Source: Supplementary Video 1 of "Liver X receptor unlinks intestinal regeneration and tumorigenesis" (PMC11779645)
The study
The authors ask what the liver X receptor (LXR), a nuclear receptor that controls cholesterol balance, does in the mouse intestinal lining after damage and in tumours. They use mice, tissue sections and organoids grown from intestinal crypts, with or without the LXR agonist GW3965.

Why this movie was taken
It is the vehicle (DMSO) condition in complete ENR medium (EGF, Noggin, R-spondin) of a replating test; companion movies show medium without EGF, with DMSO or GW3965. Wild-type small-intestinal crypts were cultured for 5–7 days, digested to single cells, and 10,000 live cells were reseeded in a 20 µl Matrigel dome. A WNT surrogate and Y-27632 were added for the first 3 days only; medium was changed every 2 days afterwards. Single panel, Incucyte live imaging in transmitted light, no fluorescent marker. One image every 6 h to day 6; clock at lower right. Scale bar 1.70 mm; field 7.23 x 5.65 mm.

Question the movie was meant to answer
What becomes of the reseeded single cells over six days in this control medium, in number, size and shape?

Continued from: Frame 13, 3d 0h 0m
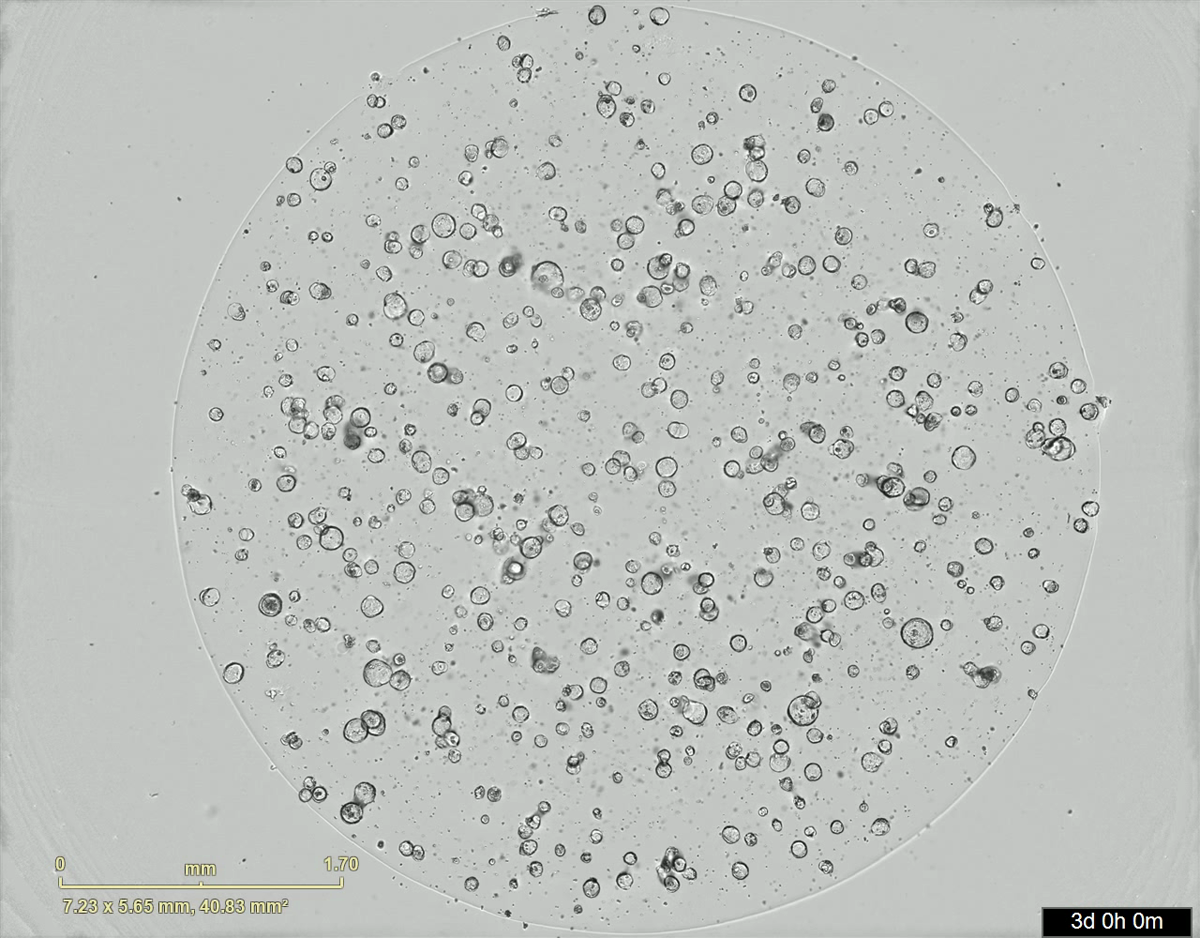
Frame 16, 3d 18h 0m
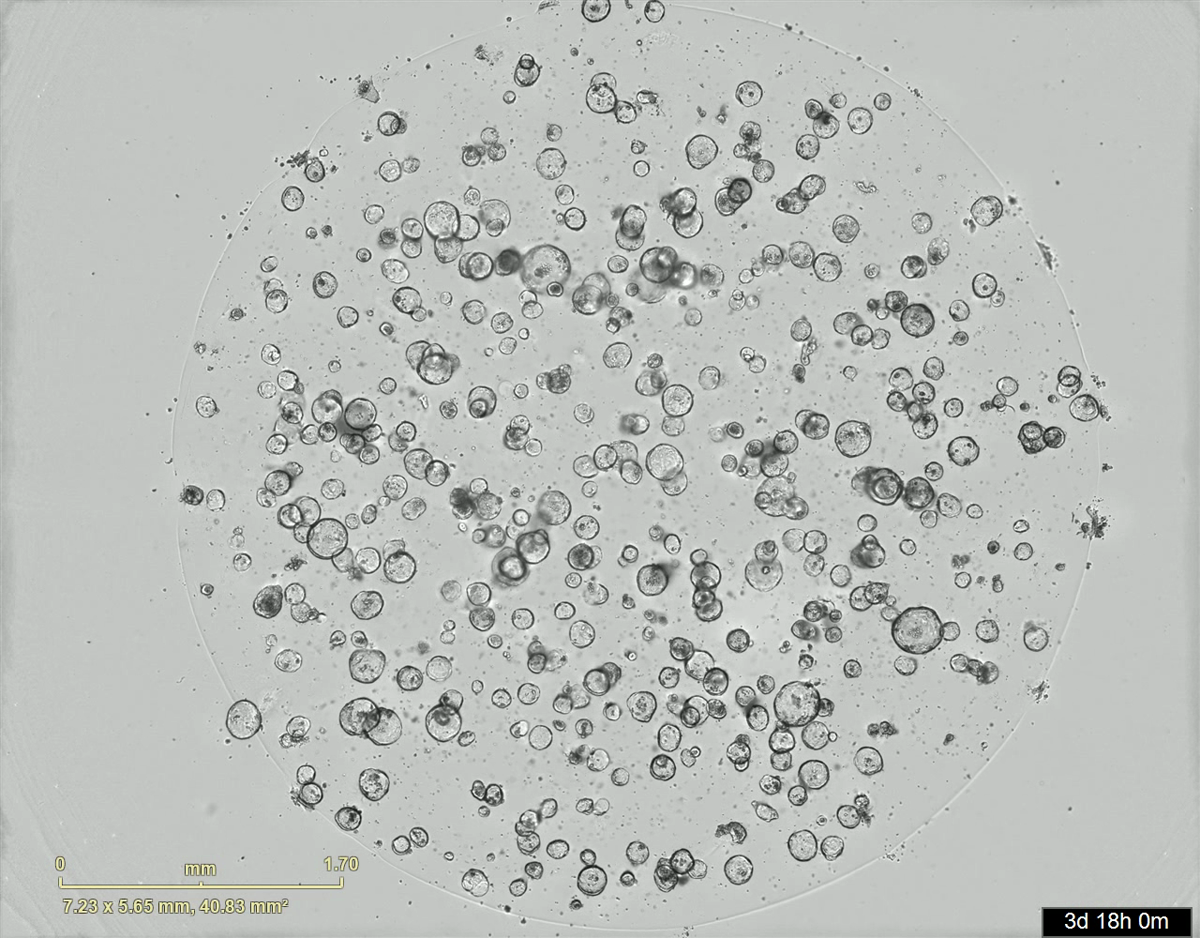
The progenitor-derived cysts keep inflating after the scheduled withdrawal of WNT surrogate and Y-27632. The largest widens steadily from about 190 to 300 µm, roughly a fourfold rise in volume, while many others reach 110–200 µm. Lumen filling still probably leads, with division supplying wall. Continued growth shows no immediate dependence on the added factors, although residual WNT signalling or newly made Paneth cells could be sustaining it; neither is visible.

More cysts carry dark specks or a central clump, consistent with shed dying cells accumulating in closed lumens, though thick wall regions remain possible.

Deflation again proves reversible. The edge cyst that shrank at 3d 0h narrows to about 130 µm at 3d 6h, then widens again to about 160 µm by 3d 12h, keeping a dark clump inside. Also near the margin, a pale, lobed cyst pair still enlarged at 3d 12h is replaced by compact dark bodies at 3d 18h, so it has at least deflated. True losses are likelier where ragged clumps appear along the rim, probably ruptured cysts or cells escaping the gel. Loss of ROCK inhibition could contribute, but similar collapses began earlier.

Outlines remain smooth and round; lobed shapes mostly reflect overlap, with no convincing crypt buds yet.

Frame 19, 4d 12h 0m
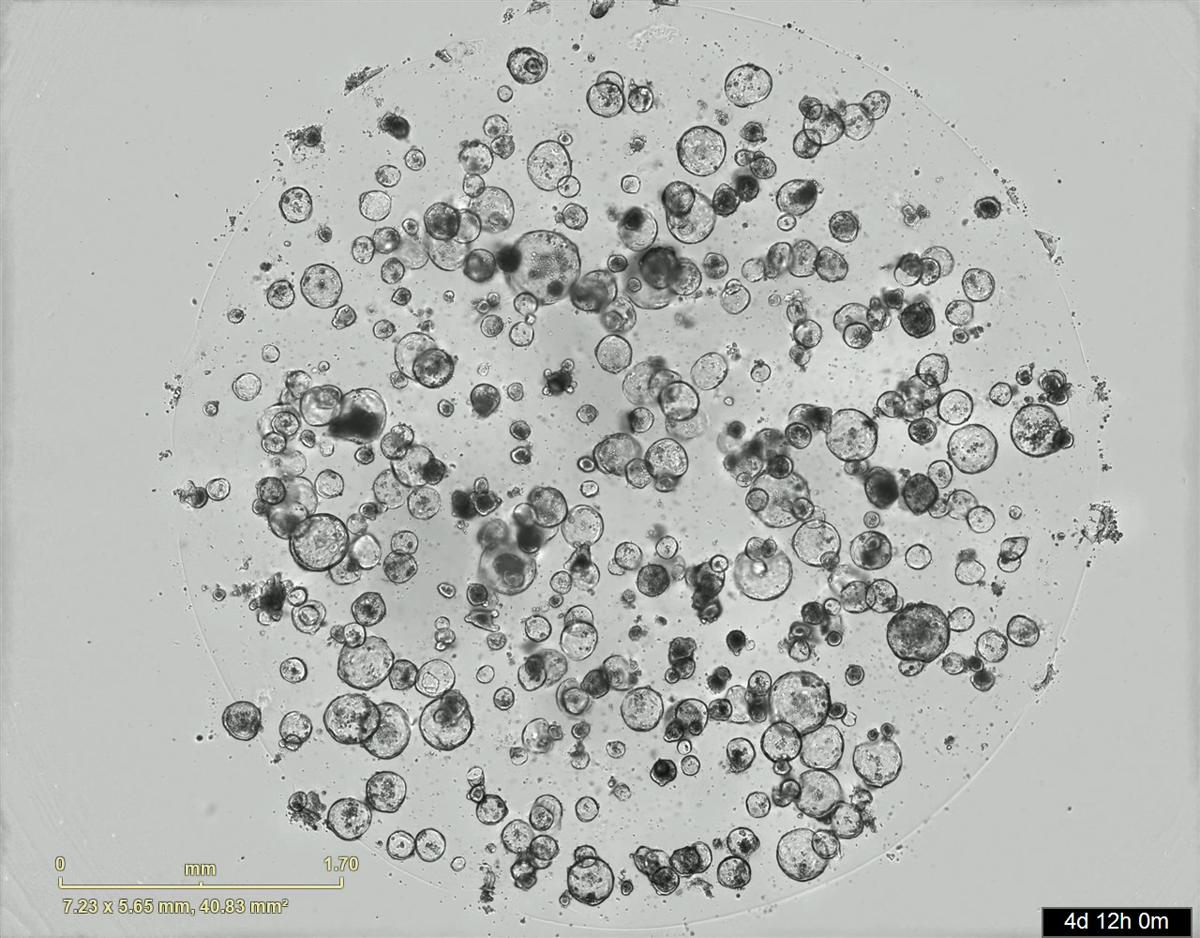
The organoids are diverging: some keep inflating as cysts, while others stop swelling and become dense. The largest cyst widens from about 300 to 440 µm, roughly a threefold rise in volume, and several others reach 250–370 µm, so swelling continues at least 1.5 days after the scheduled end of WNT surrogate. The edge cyst that had deflated earlier is among them, at about 265 µm, so an early leak does not end growth.

Meanwhile, many small and medium bodies darken progressively, most clearly from 4d 6h. Some keep their diameter and others shrink, so opacity has more than one possible cause: shed dead cells filling a closed lumen, a thicker epithelium, or collapse. One of the largest cysts darkens while still widening to about 370 µm, which favours luminal filling there.

A few dense bodies lose their round outline. One near the centre acquires several rounded knobs by 4d 6h that persist at 4d 12h, and another toward the dome edge carries a ring of finger-like knobs by 4d 12h. These are the first plausible crypt buds, although blebbing or attached dying cells could look similar. From other work, budding follows symmetry breaking and Paneth-cell emergence, neither of which can be identified here; falling exogenous WNT probably favours it.

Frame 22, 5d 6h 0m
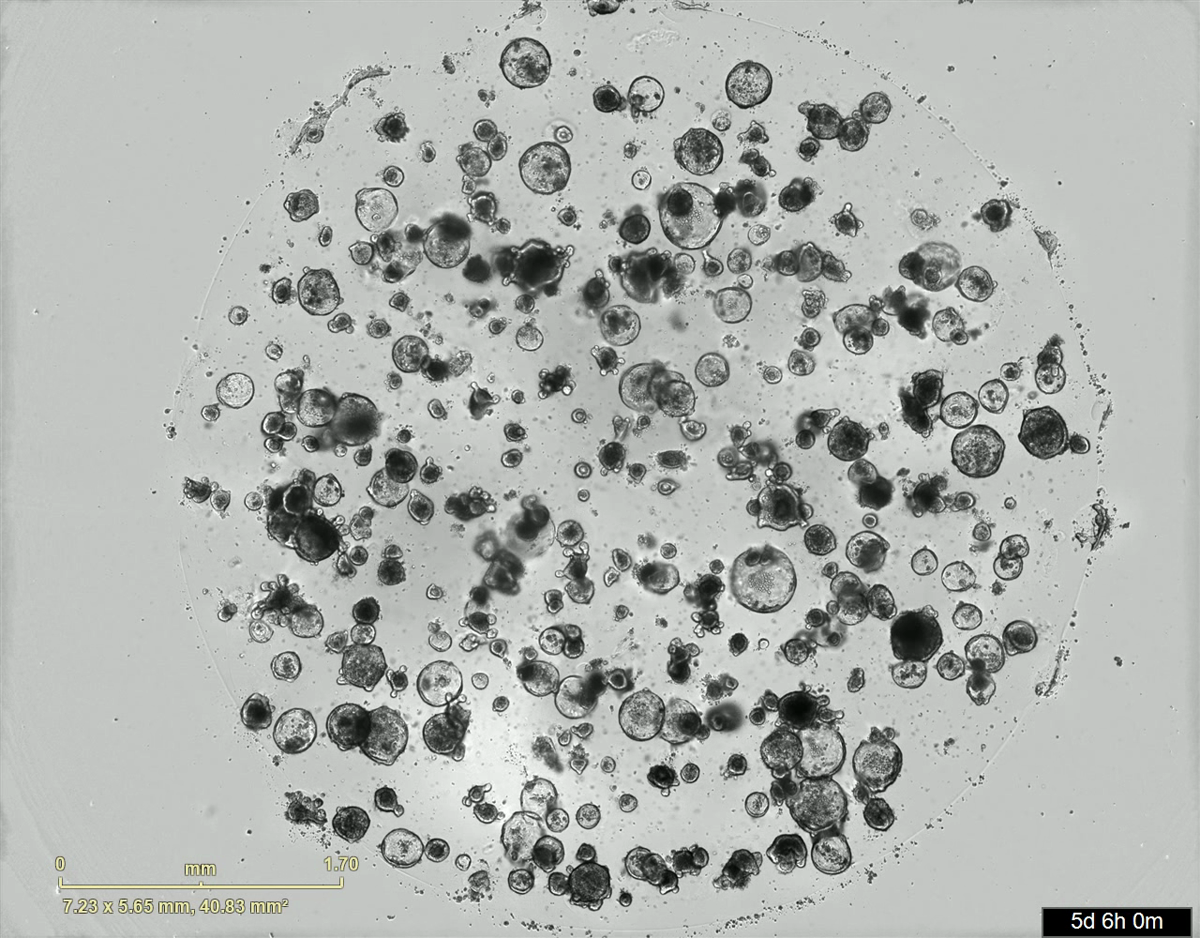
The epithelium is switching from inflation to compact, budded organoids. Crypt-like protrusions start while some cysts are still inflated. One cyst about 210 µm wide grows small pointed bumps at 4d 18h, has four by 5d 0h, then contracts to a dense core near 115 µm at 5d 6h with the same knobs on short stalks. Because these knobs precede the collapse and persist through it, wall buckling cannot explain them, and crypt buds are likelier than blebs.

The largest cyst peaks near 460 µm at 4d 18h. At 5d 0h it is darker, about 445 µm, with tiny knobs on its rim; by 5d 6h it is opaque and about 300 µm. A large pale neighbour of the biggest remaining cyst becomes angular within the same 6 h. Rupture could release fluid that fast, or enterocytes could absorb it. In other intestinal organoids, lumen reduction is required at the onset of budding, and a 60% loss is enough to drive fast budding [PMC11999871]. Opacity probably combines shed cells with a thickened wall.

Timing is staggered. One pale cyst widens from about 350 to 415 µm at 5d 0h and is just under 400 µm at 5d 6h, while one near the dome edge dips to 150 µm at 4d 18h, then refills to about 230 µm.

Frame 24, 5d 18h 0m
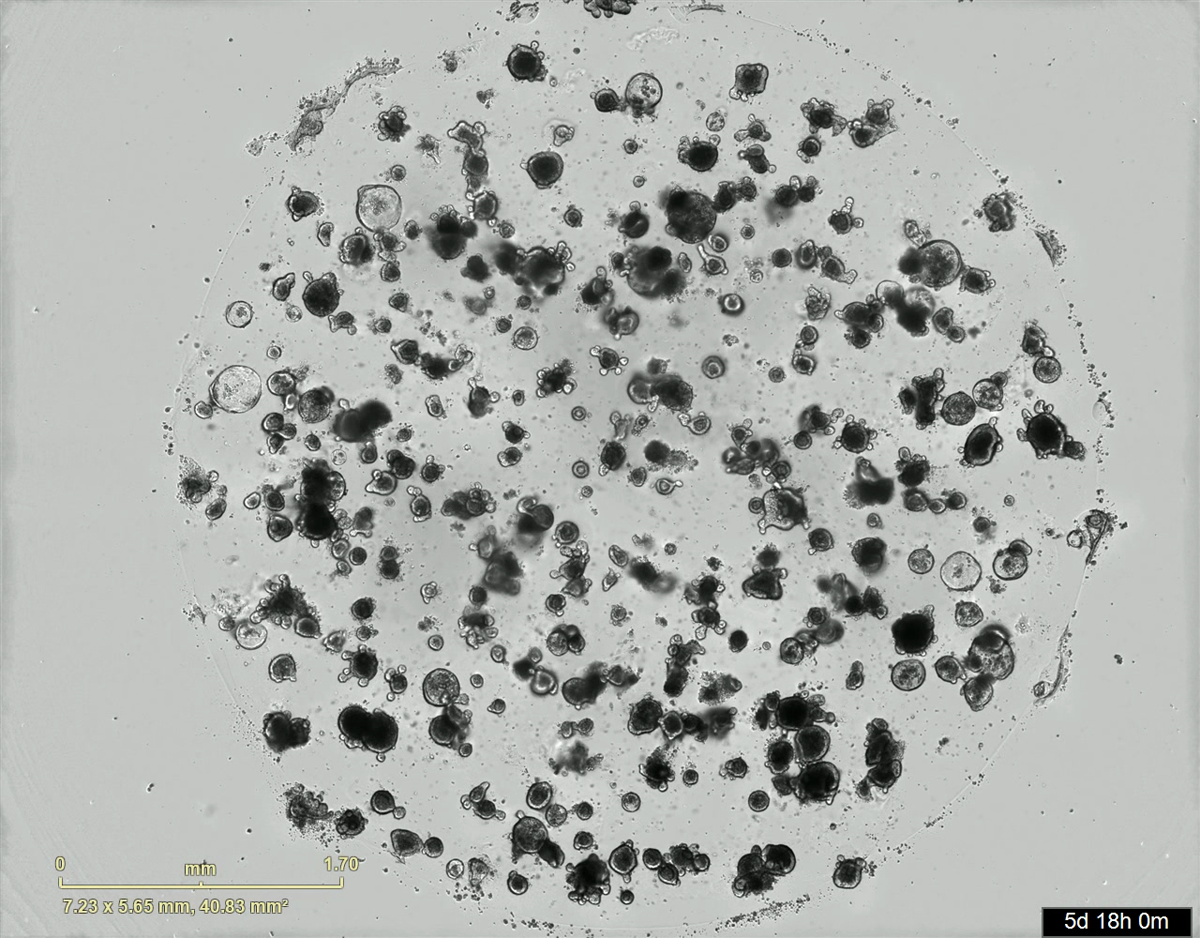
The epithelium now leaves its cystic phase across most of the dome, as cysts lose luminal volume and become dense, lumpy organoids. The big pale cyst shrinks from about 390 to 280 µm by 5d 12h, losing roughly 60% of its volume while staying round, then becomes a smaller, angular body with knobs by 5d 18h. The packed cysts beside it follow mostly in the second 6 h.

The order of draining and budding varies. In the big pale cyst, fluid leaves before prominent knobs appear. Near the top of the dome, another cyst already has a knob while about 270 µm wide at 5d 6h, then contracts to about 180 µm by 5d 18h with several knobs retained. This suggests that buds are often seeded in the inflated wall and stand out once tension falls. Absorption by maturing enterocytes or a leak could drain the lumen. Granular clouds appear beside a few bodies, which favours rupture there, but many contract without obvious spillage. Darkness alone therefore does not mean death.

Small organoids keep their rounded knobs, some on short stalks, strengthening the case for crypt buds; on freshly collapsed cysts that lacked them before, knobs could still be buckled wall. A minority continue inflating: one near the dome edge widens from about 230 to 300 µm, so timing is set partly within each organoid.

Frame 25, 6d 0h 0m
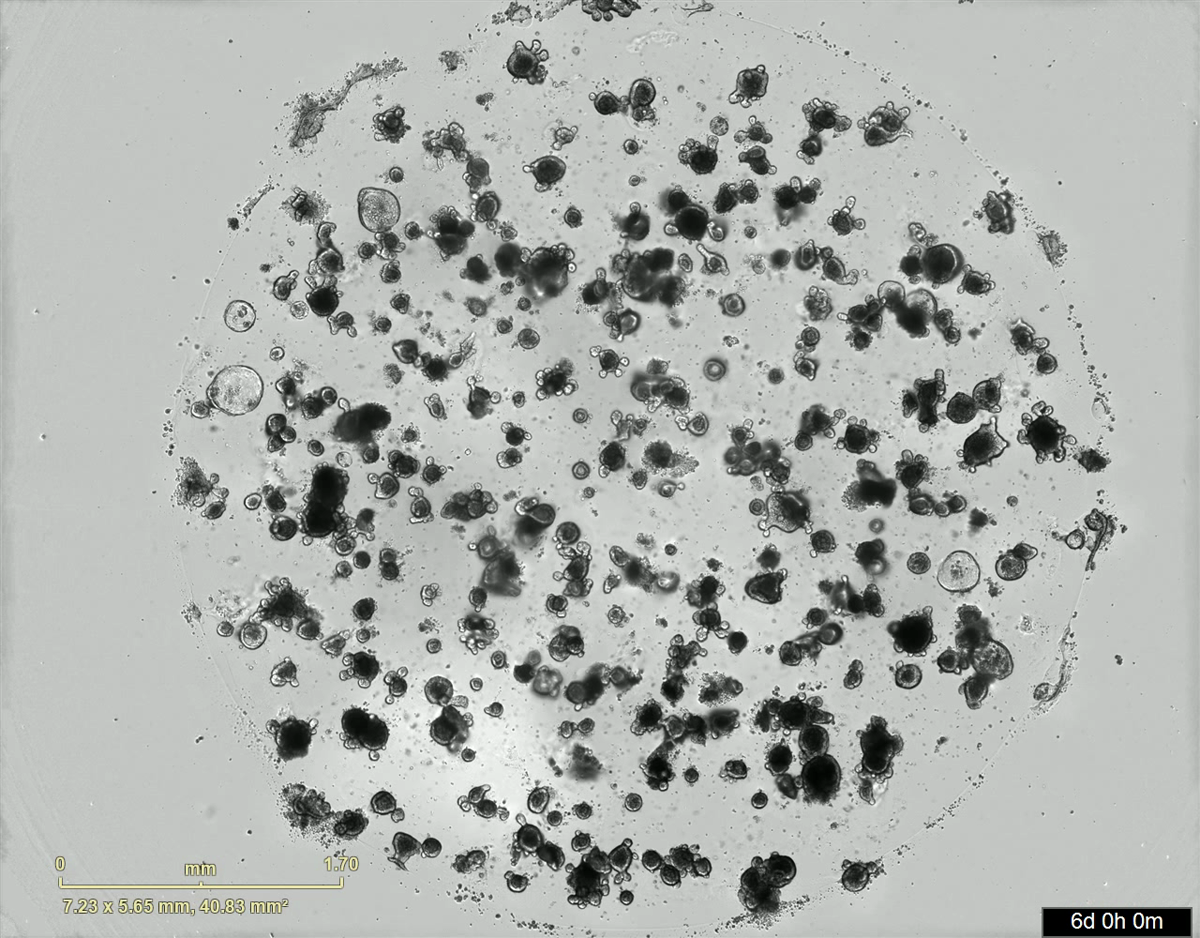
The epithelium finishes the movie mostly as compact, budded organoids, and the cyst-to-organoid switch is still spreading. Near the top of the dome, a pale cyst about 225 µm wide becomes a denser, thick-walled body of about 155 µm within 6 h. Its own outline is still smooth; the lumpy cluster against it was there before. This contraction therefore has not yet produced buds. Organoids already dense at 5d 18h mostly keep or extend their knobs. The very dark one near the dome edge, already knobbed, shows another large knob while its body narrows slightly, from about 245 to 230 µm, and a smaller angular organoid near the top gains a knob at nearly constant width. Growth of crypt-like buds is likelier than buckling in the latter. Paneth cells probably now sustain local WNT signalling, but no marker shows this.

A few large cysts remain pale; the widest is barely still growing, at about 315 µm, so some organoids have not yet switched. Granular debris beside several bodies suggests continuing shedding or rupture.

Overall, roughly 500 growing bodies could be separated on days 2–3 from 10,000 seeded cells, about 5% if largely clonal, although overlap prevents an exact final count. Vehicle-treated cells in complete ENR can thus regenerate budded structures; EGF or LXR dependence requires the companion movies.

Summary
Single cells from mouse intestinal crypts lose their niche contacts at digestion. ENR, with WNT surrogate and Y-27632 for three days, replaces part of that support. Thousands of dispersed cells show little change at 6 h. A minority enlarge between 12 and 24 h, and become small, apparently hollow cysts by 1d 6h, while most bodies stay as dots. Cysts of roughly 50–90 µm at 2d 6h reach 80–130 µm by 3d, and the largest widens from 190 µm then to a peak near 460 µm at 4d 18h. Lumen filling probably leads this swelling, with division supplying wall. A few cysts deflate and then refill.

Growth continues after the scheduled withdrawal of WNT surrogate and Y-27632. Plausible buds appear on dense bodies from 4d 6h, and on some still-inflated cysts by 4d 18h to 5d 0h. Between about 5d and 6d, most large cysts lose volume, darken and become knobbed. Most organoids end compact and many budded, consistent with crypts forming as exogenous WNT falls and Paneth cells supply it locally; neither signal nor cell type is visible.

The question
The movie answers it clearly for overall size and shape, and partly for number. Of 10,000 cells, roughly 500 form growing bodies by days 2–3, about 5% if largely clonal; overlap, debris and possible starting clumps prevent an exact count. Dispersed cells (0d 0h) become small cysts (1d 6h), then hundreds of distinct round cysts (3d), which enlarge while some turn dense (4d 12h). By 6d most are smaller than the largest earlier cysts, dense and often budded, with a few still cystic. The frames do not show which cell types were competent, how many cells each organoid contains, or any EGF or LXR effect.

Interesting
Many large cysts contract between 5d and 5d 18h. Enterocyte absorption, rupture or a shared trigger could explain this; a medium change was due around day 5. In the two companion movies without EGF, many large pale cysts persist to 6d, which weakens a simple medium-change effect, although growth there starts later. I am sure of the contraction, not the cause. Shifting the medium change, and following trapped dextran with finer imaging, would separate these.

Some cysts grow knobs while still round, then contract and keep them on stalks; others drain first. In other intestinal organoids, lumen reduction is required at the onset of budding, and a 60% loss is enough to drive it fast [PMC11999871]. Here draining may reveal and sharpen buds already seeded in the wall. I am sure of the order in several cysts, less that the knobs are crypts. Staining for lysozyme and LGR5, and blocking CFTR-driven swelling or enterocyte absorption, would test this.

Early collapse is often not death: one cyst falls from about 80 to 60 µm at 2d 0h and refills beyond 110 µm by 3d, and one near the dome edge shrinks at 3d yet passes 260 µm by 4d 12h. Pressure-driven leaks that reseal, as proposed for pancreas organoids [PMC7903752], would fit. I am sure of the refilling, unsure how common it is at 6 h sampling. Imaging every few minutes would show it.

A few cysts remain pale at 6d, the widest about 315 µm, beside budded neighbours. They may be late, or held in a WNT-high or fetal-like state without Paneth cells. I am sure they persist, unsure why. Longer imaging and staining for lysozyme, SCA1 and YAP would distinguish these.

